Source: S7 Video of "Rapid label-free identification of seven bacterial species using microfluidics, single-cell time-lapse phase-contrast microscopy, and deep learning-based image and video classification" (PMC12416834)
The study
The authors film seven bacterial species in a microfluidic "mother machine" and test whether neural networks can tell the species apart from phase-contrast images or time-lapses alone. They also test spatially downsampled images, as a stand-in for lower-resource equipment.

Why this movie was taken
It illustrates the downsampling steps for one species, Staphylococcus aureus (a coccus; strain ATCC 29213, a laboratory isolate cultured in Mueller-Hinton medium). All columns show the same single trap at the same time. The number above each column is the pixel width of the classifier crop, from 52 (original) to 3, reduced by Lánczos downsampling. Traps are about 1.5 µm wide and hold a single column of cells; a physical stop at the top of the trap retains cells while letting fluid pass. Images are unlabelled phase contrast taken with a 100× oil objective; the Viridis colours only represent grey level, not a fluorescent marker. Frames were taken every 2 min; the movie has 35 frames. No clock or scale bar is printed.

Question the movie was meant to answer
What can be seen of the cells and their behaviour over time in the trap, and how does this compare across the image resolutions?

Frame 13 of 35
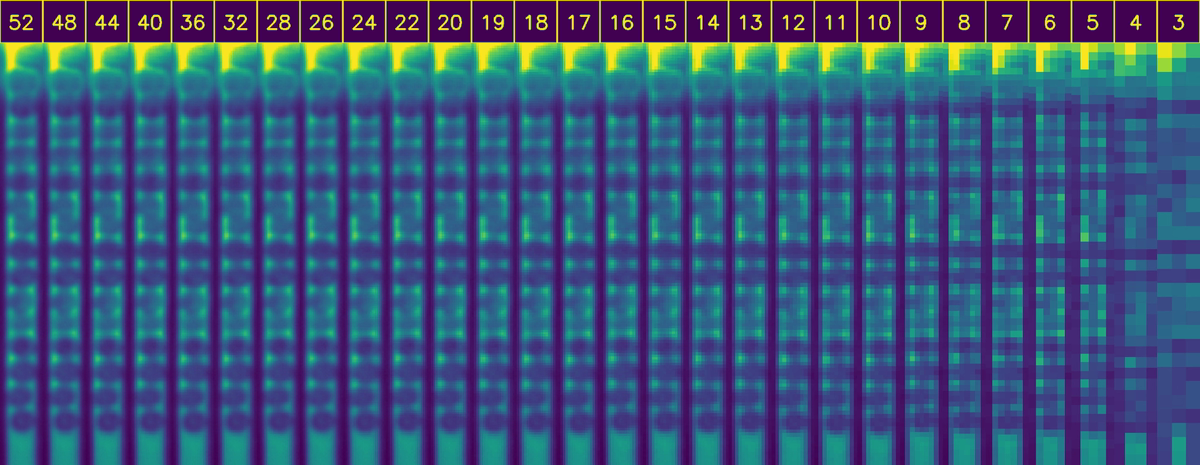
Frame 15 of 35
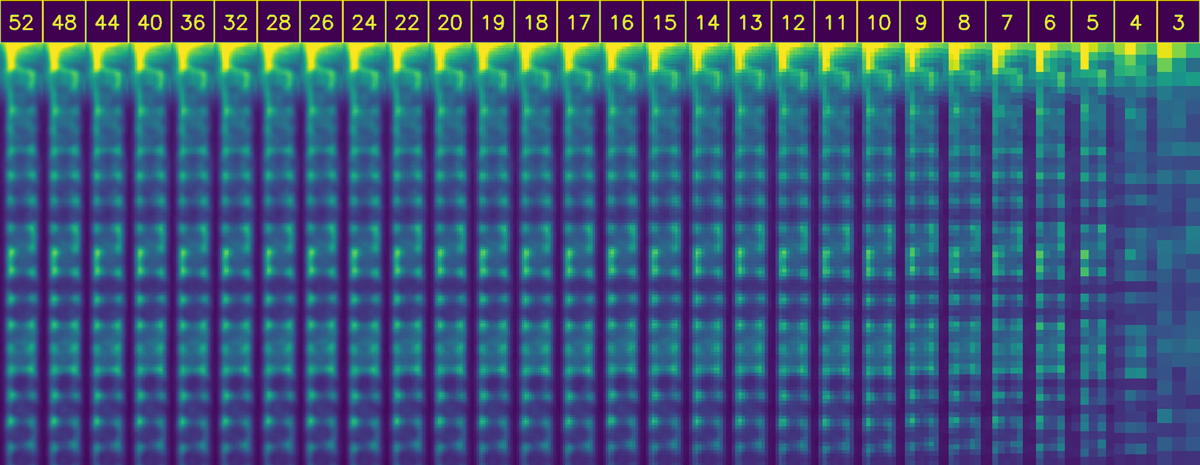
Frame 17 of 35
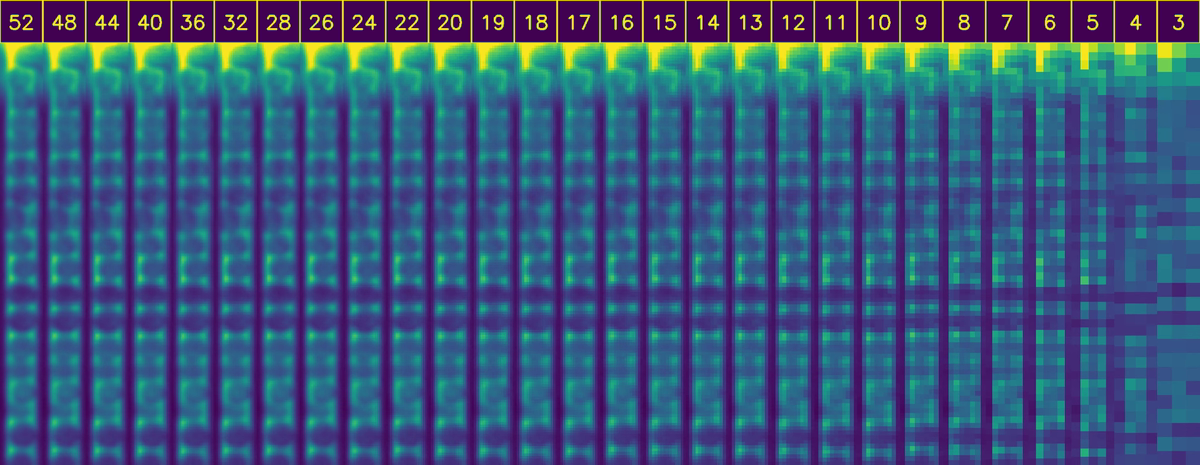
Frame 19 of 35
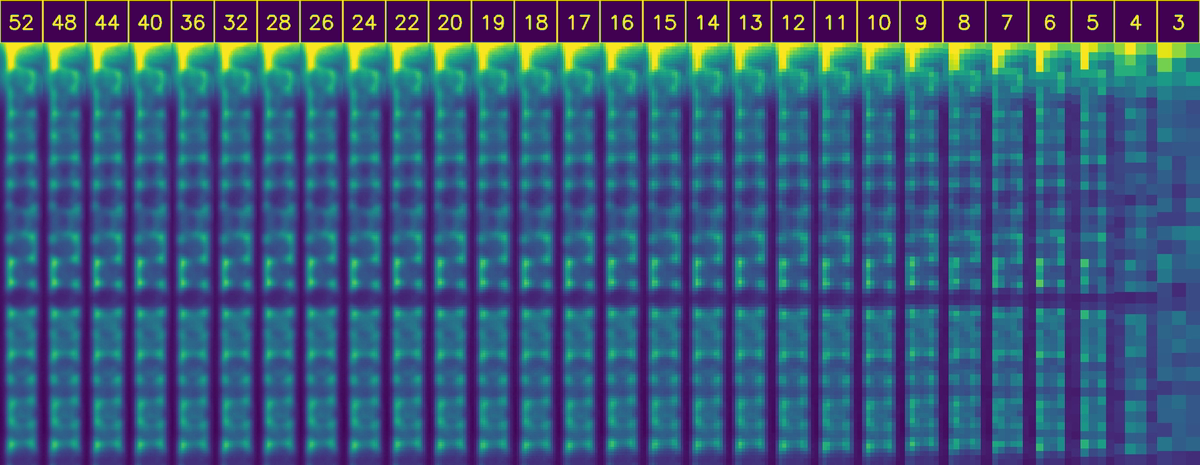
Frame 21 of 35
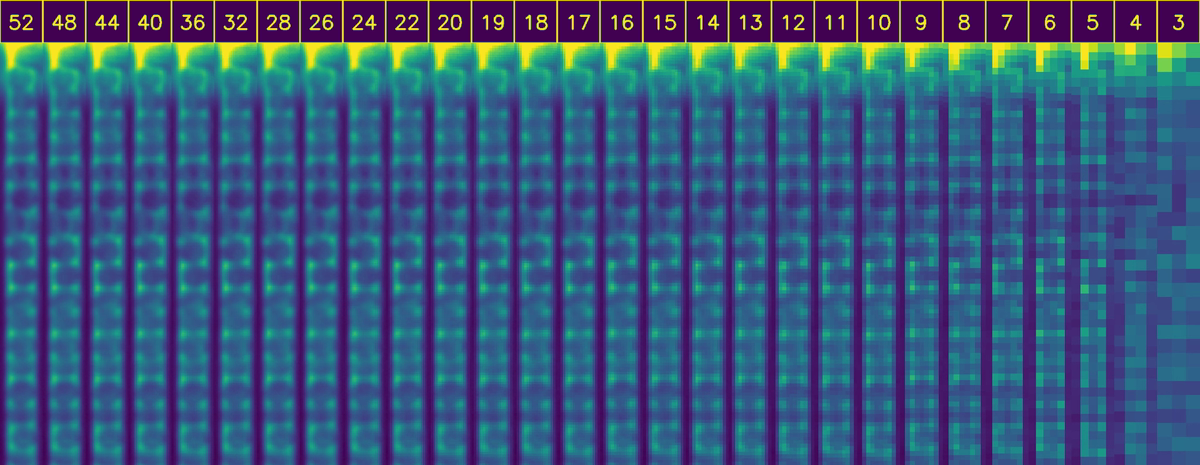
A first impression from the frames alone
Probable two-generation lineage: the two sisters from the frame 13 split reopen together about 40 min later. The notes left the ancestry of the frame 33 pair open, but the contact sheets may settle it. The unit that opens at frame 13 keeps a recognisable zigzag signature (medium at one wall for one half, at the opposite wall for the other) up to frame 27, just on the open side of the crowded stretch. If the open half moves by about three cell lengths at frame 28, as the dark/pale sequence suggests, this pair becomes the two dark neighbours that creep outward and both open at frame 33. That gives about 40 min between successive openings (20 frame intervals), with both sisters opening within the same 2 min. It favours inherited timing over chance or mechanical triggering. The weak link is identity across frame 28, where even spacing allows an error of one cell. Contact positions were read by eye.

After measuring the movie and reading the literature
Two staph sisters split again together, once
In one S. aureus trap, the two daughters of a cell that split at frame 13 can be followed to frame 33, where both split again within the same 2 minutes, about 40 minutes later; this is one pair of one, and it cannot show whether the shared timing is inherited, coincidental or mechanically triggered.

The first reader proposed that the unit that turns pale at frame 13 gives rise to the two cocci that open at frame 33. The pixels support this lineage, for one pair in one trap. At frame 13 one dark coccus is replaced by two pale halves while its outward neighbours are carried along intact, so the halves are sisters. They can be followed to frame 27. Across the doubtful step to frame 28 the image strip matches best at 70 px, three cell positions: r = 0.972, against 0.912 for one, 0.907 for two and 0.645 for four. Most of that power comes from the cells beyond the pair (0.984 against 0.942); the pair alone gives only 0.882 against 0.871. Identity thus rests on the block moving as a whole. The sisters then darken together and both are open at frame 33, 40 min after birth, within the same 2 min.

The three-cell jump has a plausible but untested cause: the crowded stretch holds four visible units at frame 27 and seven at frame 28, as if superimposed daughters unfolded into line. PMC7427965 notes that S. aureus daughters can be superimposed.

That the coincidence favours inherited timing over chance or triggering is not earned. The decisive test, many traps at faster sampling, cannot be run: none of the three other movies opened holds identifiable S. aureus. This is the only pair with birth and both later openings in view. Of three touching pairs in which both cells were ripe when the first opened, one opened in the same frame; the other two, putative sisters, lagged by 4 min and by at least one frame. A pair born at frame 6 was still closed at 42 min, with darkness differing enough to predict a lag of a few frames. Ripe cells open at roughly 0.14-0.19 per frame, so one shared frame is unremarkable. Triggering is not excluded at 2 min sampling, but 2 of 3 ripe neighbours waited.

The simplest reading is that equal sisters grow alike and ripen together. The opening is probably the known fast splitting of S. aureus, under 2 ms, perhaps blurred by reorientation, which would make the 40 min approximate. Sister correlation is established in another coccus in microfluidics (PMC5310064). The source paper does not report lineages or timing in the parts examined. What remains is a correctly traced, single and ordinary example.

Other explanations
1. Chance among ripe neighbours (about 20%, not excluded). Tracked cells at grey 42 or darker opened in 5 of 27 cell-frames, 0.19 per frame; a recount with rounding gives 5 of 29 (0.17), and 3 of 22 (0.14) with A and B removed. A ripe neighbour thus opens in the same 2 min roughly once in five to seven times. That both were ripe at once follows from shared birth, so chance and sister similarity overlap.

2. Mechanical trigger (15-20% as the cause of exact coincidence, not excluded at 2 min sampling). For: A and B touch and both were near threshold. Against as a rule: in 2 of 3 ripe touching pairs the neighbour stayed closed. PMC4999543 reports chain-reaction snapping in Streptomyces.

3. Wrong identity across frame 28 (about 8%). A and B alone barely separate three cells from one (0.882 against 0.871); their outer neighbours do (0.984 against 0.942).

4. Splice, focus or display artefact (below 3%). Trap-wall and stop intensity are steady around frames 13, 28 and 33.

5. Two mothers at frame 13 (below 5%). Only one dark body was replaced; both outer neighbours move along intact.

6. Opening as reorientation of already separated, stacked daughters (about 25% as part of the signal). Both opening times, and the 40 min, would then be approximate.

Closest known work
Nearest: PMC5310064 (opened). Synechocystis, a coccoid cyanobacterium in microfluidics: sister generation times highly correlated, mother-daughter not, explained by an adder rule; asymmetric sisters differ more. Same phenomenon with real statistics; different species, 16.9 h cycle. Left as new here: a single S. aureus example in a mother machine.
PMC9822260 (opened): sister interdivision correlations and inheritance models; S. aureus not treated in the passages read.
PMC4557339 (opened): S. aureus splits in under 2 ms into daughters of about half the mother volume; no sister timing in the passages read.
PMC7427965 (opened): S. aureus sister division-plane angles; daughters dividing parallel to the slide become superimposed. Geometry, not timing.
PMC4999543 (opened): fast mechanical separation; chain-reaction snapping in Streptomyces.
PMC13170230 (opened): S. aureus chains in narrow channels; no sister timing in the passages read.
PMC9733580 and PMC12607732: abstracts only.

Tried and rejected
- One-, two- and four-cell shifts at frame 28: worse than three.
- Matching A and B alone across frame 28: nearly non-discriminating, 0.882 against 0.871; counts against using their own texture as identity.
- S9 as a source of more S. aureus traps: no cell signal in Cy5.
- Optical mass conserved through opening, as a test of reorientation: 3646 before, 2885 after at frame 33; only partly conserved with a crude index, so not used.
- Grey similarity as proof of sisterhood: pairs born or inferred born in the movie differ by 3-8 levels on average, but a non-sister pair of unlike age (B and S21a) by only 5.9, so it is not diagnostic. P and Q stay putative.
- A simultaneous opening far away at frame 17 (grey 42 to 65): inferred only, not counted.

